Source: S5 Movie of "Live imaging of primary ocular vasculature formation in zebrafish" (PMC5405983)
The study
The authors film living, tricaine-anaesthetised zebrafish embryos with a multi-photon microscope (20x/1.0 water objective) to describe the anatomy of the first blood vessels of the eye and where they come from. Pigment was suppressed with PTU or by using albino mutants.

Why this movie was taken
It covers a later period than the paper's dorsal and lateral movies, from a different angle. One Tg(flk1:EGFP)k7 embryo, with no experimental perturbation described, is filmed from 1.25 days post fertilization for 34 h. EGFP is expressed in endothelial cells, so the single grey channel shows vessel walls and sprouts, whether or not they have a lumen; it does not distinguish artery from vein. Single panel, rostral-lateral view, mainly the right eye; rostral is right, dorsal is up. Z stacks were taken every 35 min and made into 3D reconstructions; 60 frames, played at 4 per second. The two frames supplied have no clock, labels or scale bar.

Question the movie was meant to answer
How do the vessels inside and around the eye change in position, shape and connections over this period?

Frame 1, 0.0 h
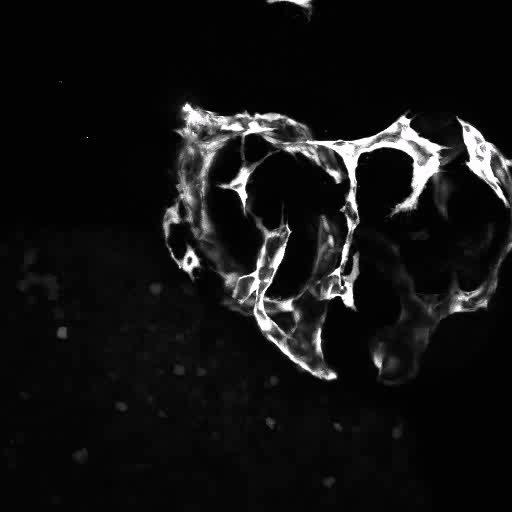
The eye of this embryo is building its first blood supply. Endothelial cells, marked by flk1-driven EGFP, bud from the head vessels, migrate with exploratory filopodia, join one another and hollow into tubes. In zebrafish, radial vessels over the eye surface come to meet a ring around the lens, while hyaloid cells enter through the ventral choroid fissure to reach the back of the lens. VEGF typically drives such sprouting, and flk1 encodes one of its receptors. The unperturbed time-lapse asks how these separate parts are rearranged and connected; EGFP reports endothelium, not blood flow.

At 1.25 days the network is patchy. Vessels already border much of the eye, but its interior is only partly vascularised. Dorsally, a star-shaped endothelial cell or small cluster, probably the start of the dorsal radial vessel, hangs by thin processes from the vessels above. A broader ventral sprout, probably entering at the fissure, has bright walls around a darker core, which may be an early lumen, and ends in fine filopodia. A faint strand seems to bridge the two, but depth overlap in the reconstruction could mimic contact. Rostrally, a slender vessel descends from the dorsal trunk, probably the cranial division of the internal carotid artery, which borders the rostral eye margin in zebrafish (PMC4406013).

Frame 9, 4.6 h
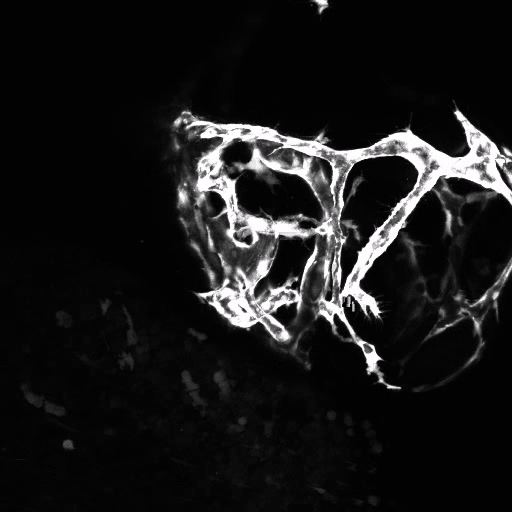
The two sides of the eye's surface vasculature join over this interval: the star-shaped dorsal endothelial cells first extend down to the ventral sprout, which broadens into a sheet probably spread over the lens back. They then send filopodia rostrally. A thin strand spans the gap to the rostral vessel by about 2.9 h, where short processes meet it, and has become a thick cord by 4.6 h. Probably a tip-cell contact became a stable junction along which cells advanced. This cord is probably the nasal radial vessel, which in other embryos reaches the carotid division at 31–33 h post fertilization (PMC4406013), slightly earlier than here. Meanwhile the dorsal cells' slender dorsorostral tether disappears while the caudal link thickens, consistent with the pruning of one of two starting dorsal sprouts described there.

Around the rostral eye margin, two blunt segments close into one continuous vessel. Between the eyes, the dorsal trunk bridges its gap by 1.7 h. Its descending sprout meets a process rising from below by about 1.2 h, then thickens, with dark interior suggesting a lumen. By 4.6 h its lower end splays free filopodia, so a lasting ventral connection is unproven.

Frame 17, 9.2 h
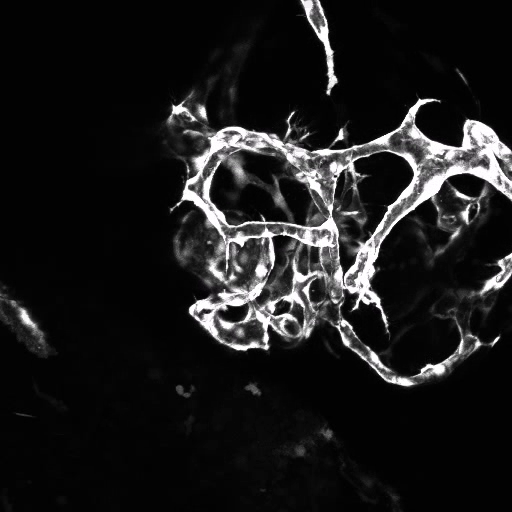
The eye's surface vessels are maturing from ragged migrating cords into smooth tubes. The nasal radial vessel first thins, then by 8.6 h has parallel bright walls around a dark core, continuous with the remodelled dorsal radial vessel. Its cells have probably rearranged around a shared lumen, which would open a route across the eye, though flow isn't shown. The ring-like foot on the ventral sheet shrinks to a thin process, so the dorsal-to-ventral junction I described was either transient or depth overlap.

Behind it, the hyaloid sheet rounds into a cup with a distinct rostral edge, probably moulded by the lens, while ventral sprouts interconnect into small loops, possibly the start of a plexus behind the eye.

Beneath the forebrain, the ventral strand meets a process from the opposite eye's vessel by about 5.2 h, then thickens. The interocular vessel still ends in filopodia, unjoined. Above, a new sprout descends steadily toward the dorsal trunk, whose own sprouts lengthen, but they haven't met.

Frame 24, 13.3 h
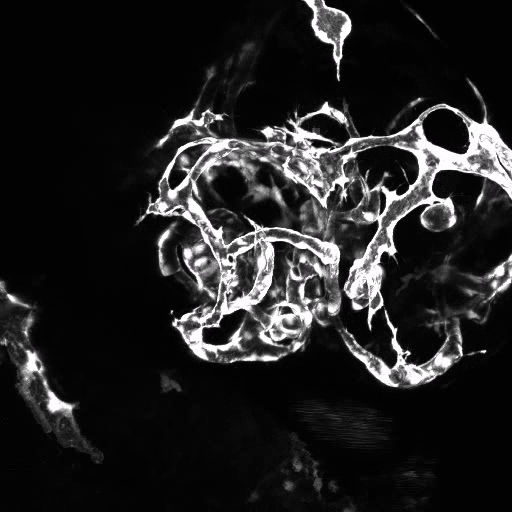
The eye's surface network gains the rostral half of its ring around the lens. The thin process left at the dorsal-nasal radial junction elongates ventrally, touches the vessels near the fissure by about 11.5 h, and thickens into a perforated cord, probably the rostral part of the superficial annular vessel, which forms here at about 40 h post fertilization in other embryos (PMC4406013). The gaps suggest several cells not yet arranged around one lumen. Meanwhile the nasal radial vessel loses its pointed dorsal link, fully detached by about 11.5 h, and the plexus above ends in filopodia. This matches the known pruning of the dorsal carotid division after a nasal vessel joins it, which elsewhere accompanies changes in flow (PMC3795766). Behind the ring, the hyaloid cup's rostral rim condenses into a thick curved cord, as the sheet resolves into separate vessels.

Along the dorsal trunk, sprouts arch over and fuse, closing a rostral loop by about 11.5 h and a smaller caudal one later. The interocular vessel's filopodial strand reaches the ventral vessel by about 12.1 h, but is not yet a tube. The sprout above stops descending and balloons, as does a rostral sac; pressurised blind lumens are possible. Caudoventrally, an endothelial sheet advances into view, possibly the common cardinal vein.

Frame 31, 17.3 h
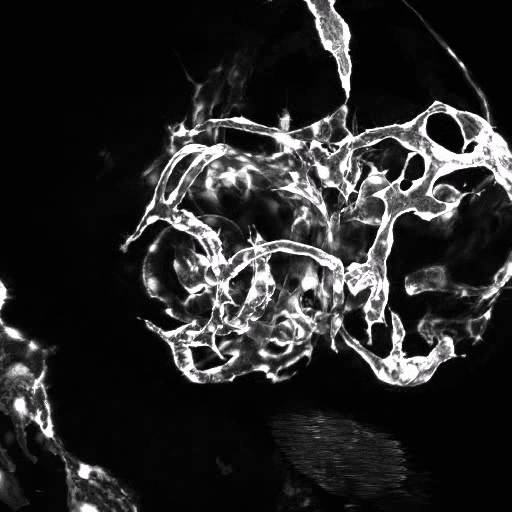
The dorsal head vessels are now approaching one another while the eye's own radial tubes hold their layout. The ballooned sprout above stays swollen until about 15 h, then becomes a longer, more even tube. A hair-thin filament leads it from about 14.4 h, and its tip touches a peak rising from the dorsal trunk only by 17.3 h, through a narrow neck. A blind lumen probably redistributed its volume as the cells advanced. Beside this contact the smaller trunk loop closes up, while caudally, filopodial fragments fuse into a smooth vessel over the eye by about 16.1 h.

Behind the eye, deep endothelial strands multiply ventrally and rostrally, probably the choroidal plexus forming.

The interocular vessel adds small loops with the trunk, but its ventral link did not endure: a tapered stub now faces its descending end without a clear strand between. The rostral half of the annular ring remains irregular. In the opposite eye, a blunt, blind tube appears.

Ventrally, a streaked patch of tissue, in view since about 12.7 h, moves faster than the scan, consistent with beating endocardium; that would supply pressure for lumens, but flow itself is unseen.

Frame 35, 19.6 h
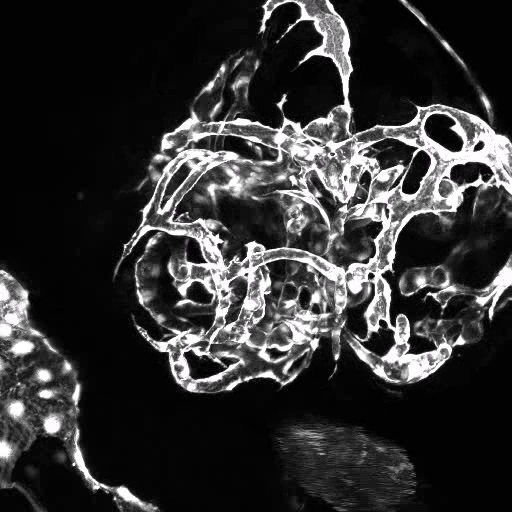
The eye's vessels are now hollowing out while the caudal half of the annular ring is still being built by migration. A dorsal sprout from the radial junction extends ventrally and a ventral one curves dorsally toward it, the two sources known for this segment (PMC4406013), but a gap remains. Behind the lens, the caudal hyaloid arc widens and gains a clearer inner space, while the blunt lobe beside it becomes tubular and borders an open hole. The cup is probably resolving into lumenised branches. Deep strands behind the eye, probably choroidal plexus, fill in further.

The interocular vessel renews its ventral link: by about 18.4 h its processes touch the stub, which changes from tapered to blunt and tube-like. Thin strands remain at the contact, so continuity of the lumen is unproven. Dorsally, the trunk's peak swells but its neck stays threadlike, as if fluid reached a closed junction; the vessel above sends out new caudal sprouts.

Caudoventrally, the endothelial sheet broadens and its ragged edge smooths. Its bright spots are probably thick perinuclear regions in flat cells, compatible with an expanding cardinal vein wall.

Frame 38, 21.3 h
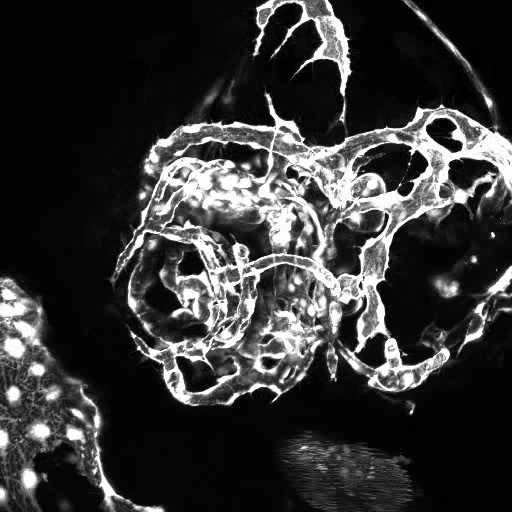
The network is now being sorted: some links widen while others wither. Along the rostral trunk, one limb of a loop thins to a beaded thread and two openings nearly merge, probably because endothelial cells retract from a redundant branch. The swollen trunk peak collapses by about 20.2 h, leaving only a tapering filament to the vessel above, so their contact has not matured into a tube; the bulb's fluid may have drained into the trunk or leaked. Nearby, caudal sprouts above lengthen toward a rising trunk sprout without meeting it.

The interocular vessel instead swells on both sides of its ventral contact, which stays constricted, so lumens may be pressing on a junction not yet fully open. The rostral half of the annular ring becomes narrower and smoother, with more parallel walls. Its caudal half remains unclosed, though the dorsal sprout thickens.

The opposite eye's blunt tube swells at its tip by 20.2 h, then collapses into a spike and a compact knot by 21.3 h, a real shape change that suggests a blind lumen losing fluid. Behind the eye, the probable choroidal plexus becomes dense.

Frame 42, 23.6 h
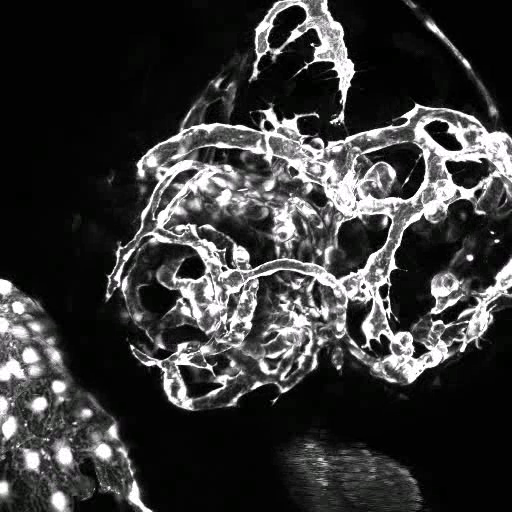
The embryo is rerouting the interocular vessel rather than simply opening its ventral contact. The segment below the contact narrows and splits by 22.5–23.1 h into perforated strands, with a slender side filament, while the upper part stays broad and is linked by short processes to the rostral end of the nasal radial vessel. The lumen-pressing idea I offered at 21.3 h therefore looks less likely. Cells may be leaving the ventral limb for the eye-ward route, although flow is unseen.

Dorsally, the upper vessel's tip turns beaded and ragged, with at most a hair-thin filament to the trunk, so this link is barely held. Its caudal sprouts meet each other, closing a loop. The lowest of them touches the trunk sprout by a fine strand at 22.5–23.1 h but has let go by 23.6 h, as that sprout shortens and branches.

Rounded, bright-walled swellings now stud several vessels, and the collapsed knot near the opposite eye re-forms as a bulb. These could be pressurised blind lumens, imaging stress, or blebs like the transient spheres known on zebrafish brain vessels, which are not driven by blood flow (PMC10110397). The caudal half of the annular ring remains open.

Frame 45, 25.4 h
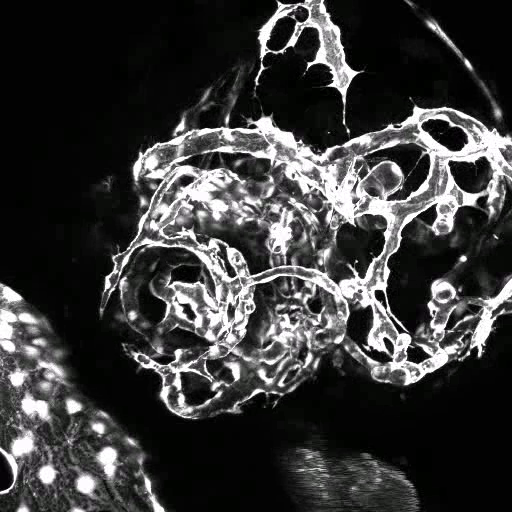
The embryo is again trying to join its dorsal vessels while dividing the hyaloid cup into branches. From the ragged tip above the trunk, a clear thin filament extends to the trunk by 24.2 h and persists. Caudally, a second fine strand descends from the loop and reaches the trunk sprout by about 24.8 h, as that sprout shrinks to a small peak. Both are probably exploratory tip-cell processes; neither has become a tube.

Behind the lens, the central hyaloid plate opens a slit by 24.8 h that widens by 25.4 h. Its cells are probably parting to separate adjacent branches.

In the caudal gap of the annular ring, the dorsal sprout lengthens to a finer tip. The ventral one throws out a brief filament, then becomes broader with a small hollow, but the gap persists.

The swelling within the trunk loop enlarges into a smooth-walled balloon, consistent with fluid pressure, while the interocular vessel's ventral limb stays split.

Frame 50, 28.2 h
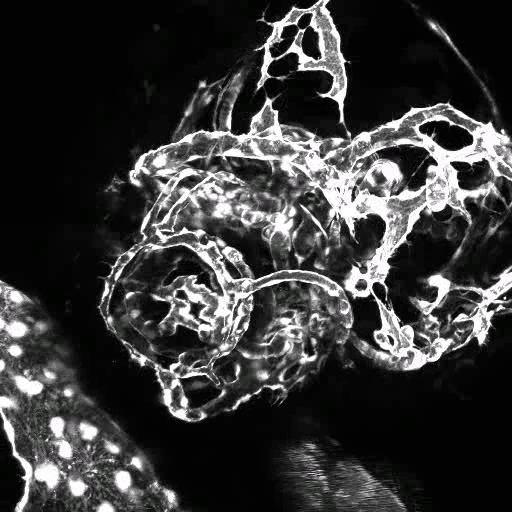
The embryo closes the annular ring around the lens. On its caudal side the dorsal sprout's tip reaches the ventral one at about 26.5 h, and a continuous cord follows by 27.1 h. By 28.2 h the join is thicker and rounder, probably because cells slide over the first contact, though one open lumen is unproven. The rostral-then-caudal order matches other embryos, whose ring closes at about 53–54 h post fertilization (PMC4406013), a few hours earlier than here. Completing it could offer blood alternative routes between the radial vessels.

Behind the lens, the hyaloid plate resolves further into lobed, tortuous branches.

Above the eye, the trunk's shrunken peak regrows into a broad, probably hollow cone, its tip linked by fine processes to the loop above, while the rostral filament still persists without widening.

The balloon rounds up until 27.7 h, then abruptly crumples by 28.2 h. Such slow filling and fast collapse fits a pressurised blind lumen or bleb losing fluid.

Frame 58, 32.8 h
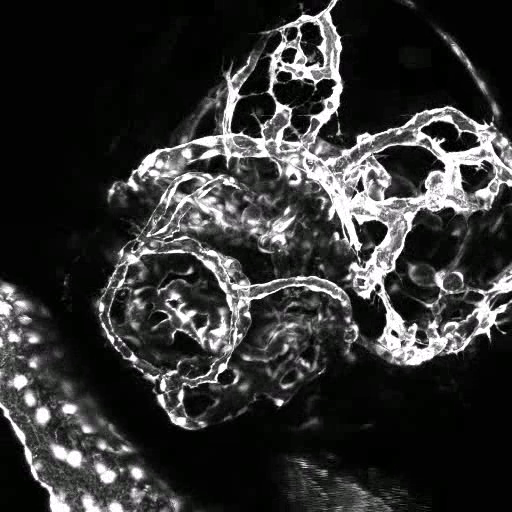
The embryo strengthens its dorsal trunk connection through a new route. The trunk's cone joins the loop above through a thicker link by about 30 h, while diagonal strands appear rostral to it. By 31.1 h, a sprout climbs from the trunk along this side and by 32.8 h forms a stout, irregular cord to the upper vessel. The older filament meanwhile loses the trunk and dangles as a beaded tip, so endothelial cells probably reinforced the new path as the thin one let go. Caudally, a neighbouring vessel becomes linked to the plexus by thin strands.

The annular ring's caudal half now shows parallel walls around a darker core, suggesting that last interval's join is lumenising. Behind the lens, the hyaloid branches become finer and the pale caudal hyaloid arc breaks into short patches, through remodelling or a change in depth.

Along the rostral eye margin, spiky processes lengthen toward the interocular vessel's lower end without clear contact.

The crumpled balloon partly refills as a taller, narrower sac near 30 h, then shrinks again, favouring filling and leakage. Two thin-walled bulbs inflate abruptly toward the opposite eye after 32.3 h.

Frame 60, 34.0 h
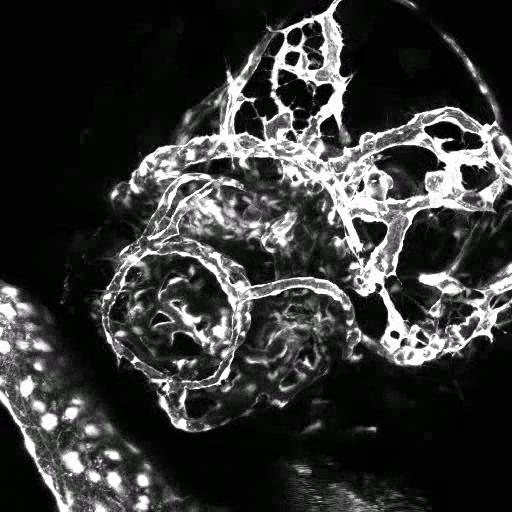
The eye's own circuit is settling while the head vessels keep remodelling. At the ventral junction of the annular ring, a small side loop and irregular arch disappear, leaving a smoother tube joined to the ventral radial vessel. Endothelial cells probably merged or withdrew redundant branches. The ring, its dorsal and nasal radials, and the hyaloid branches otherwise hold their layout.

Above the trunk, the dangling rostral tip thickens by 33.4 h and reaches back close to the trunk by 34.0 h, so this route is still being explored. Meanwhile the caudal vessel's thin link shortens to a stub with fine filaments, consistent with retraction, while new fine strands join it to the plexus higher up.

The two bulbs toward the opposite eye persist at 33.4 h, then collapse into dense, blunt processes. The trunk loop's balloon stays small and blunt but carries a little side bulb. This fits local fluid filling and loss, probably in blind lumens or blebs. Shape alone cannot show which vessels carry blood.

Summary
Endothelial cells of this embryo build the eye's circulation from separate sprouts: filopodia explore, contacts become cords, cords hollow, and surplus links withdraw. From 0 to 4.6 h the dorsal sprout joins the rostral border vessel, probably the carotid division, and by 8.6 h this nasal radial vessel looks tubular. By 11.5 h the border vessel's dorsal link is pruned, as known in other embryos (PMC3795766), and a cord growing ventrally reaches the fissure region as the rostral half of the annular ring. Two caudal sprouts meet at about 26.5 h, and at 34.0 h a smooth ring surrounds the lens. This rostral-then-caudal order matches earlier work (PMC4406013). Behind the lens, the hyaloid sheet becomes a cup, opens slits by 24.8 h and resolves into fine branches. Behind the eye, a dense, probably choroidal plexus fills in mainly between 13 and 25 h. Between the eyes, the descending vessel touches, loses, regains and then splits its ventral link while connecting toward the eye. Above, links to the dorsal trunk form and retract until a meshwork spans them after 31 h. Beating ventral tissue suggests a working heart.

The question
The movie answers this partly. It clearly shows the superficial eye vessels changing from unconnected sprouts (0.0 h), through the nasal connection and rostral ring (13.3 h) and an open caudal gap (21.3 and 25.4 h), to a closed ring with dorsal, nasal and ventral radial vessels (34.0 h). Hyaloid remodelling and deep plexus growth are visible, but their exact connections are not, because depth overlaps in the reconstruction. The interocular vessel's shift from ventral to eye-ward links is fairly clear, although its lumen continuity is uncertain. One embryo cannot show how variable the sequence is, and EGFP reveals neither flow nor artery or vein identity.

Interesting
1. Thin-walled bulbs fill and collapse: one inside the trunk loop crumples by 28.2 h and partly refills, and others near the opposite eye collapse at about 21 and 34 h. They could be pressurised blind lumens or imaging stress, or endothelial blebs like the flow-independent spheres of zebrafish brain vessels (PMC10110397). Confidence that collapse recurs is high, that one bulb truly cycles moderate; the cause is uncertain. Test with injected fluorescent dextran, a membrane reporter, brief heartbeat arrest and reduced laser exposure.

2. Links above the trunk are repeatedly made and lost (17.3–34.0 h). Lasting contact may need flow or a mature junction. Confidence in the turnover is moderate, since thin processes can fade in depth. Test by imaging VE-cadherin and red blood cells together, with and without circulation.

3. The caudoventral endothelial sheet broadens by 21.3 h and is a two-edged band at 34.0 h. This may be a cardinal vein narrowing over the yolk. Its identity is probable; growth of the head could also shift it in view. Test with nuclear tracking and a venous marker.

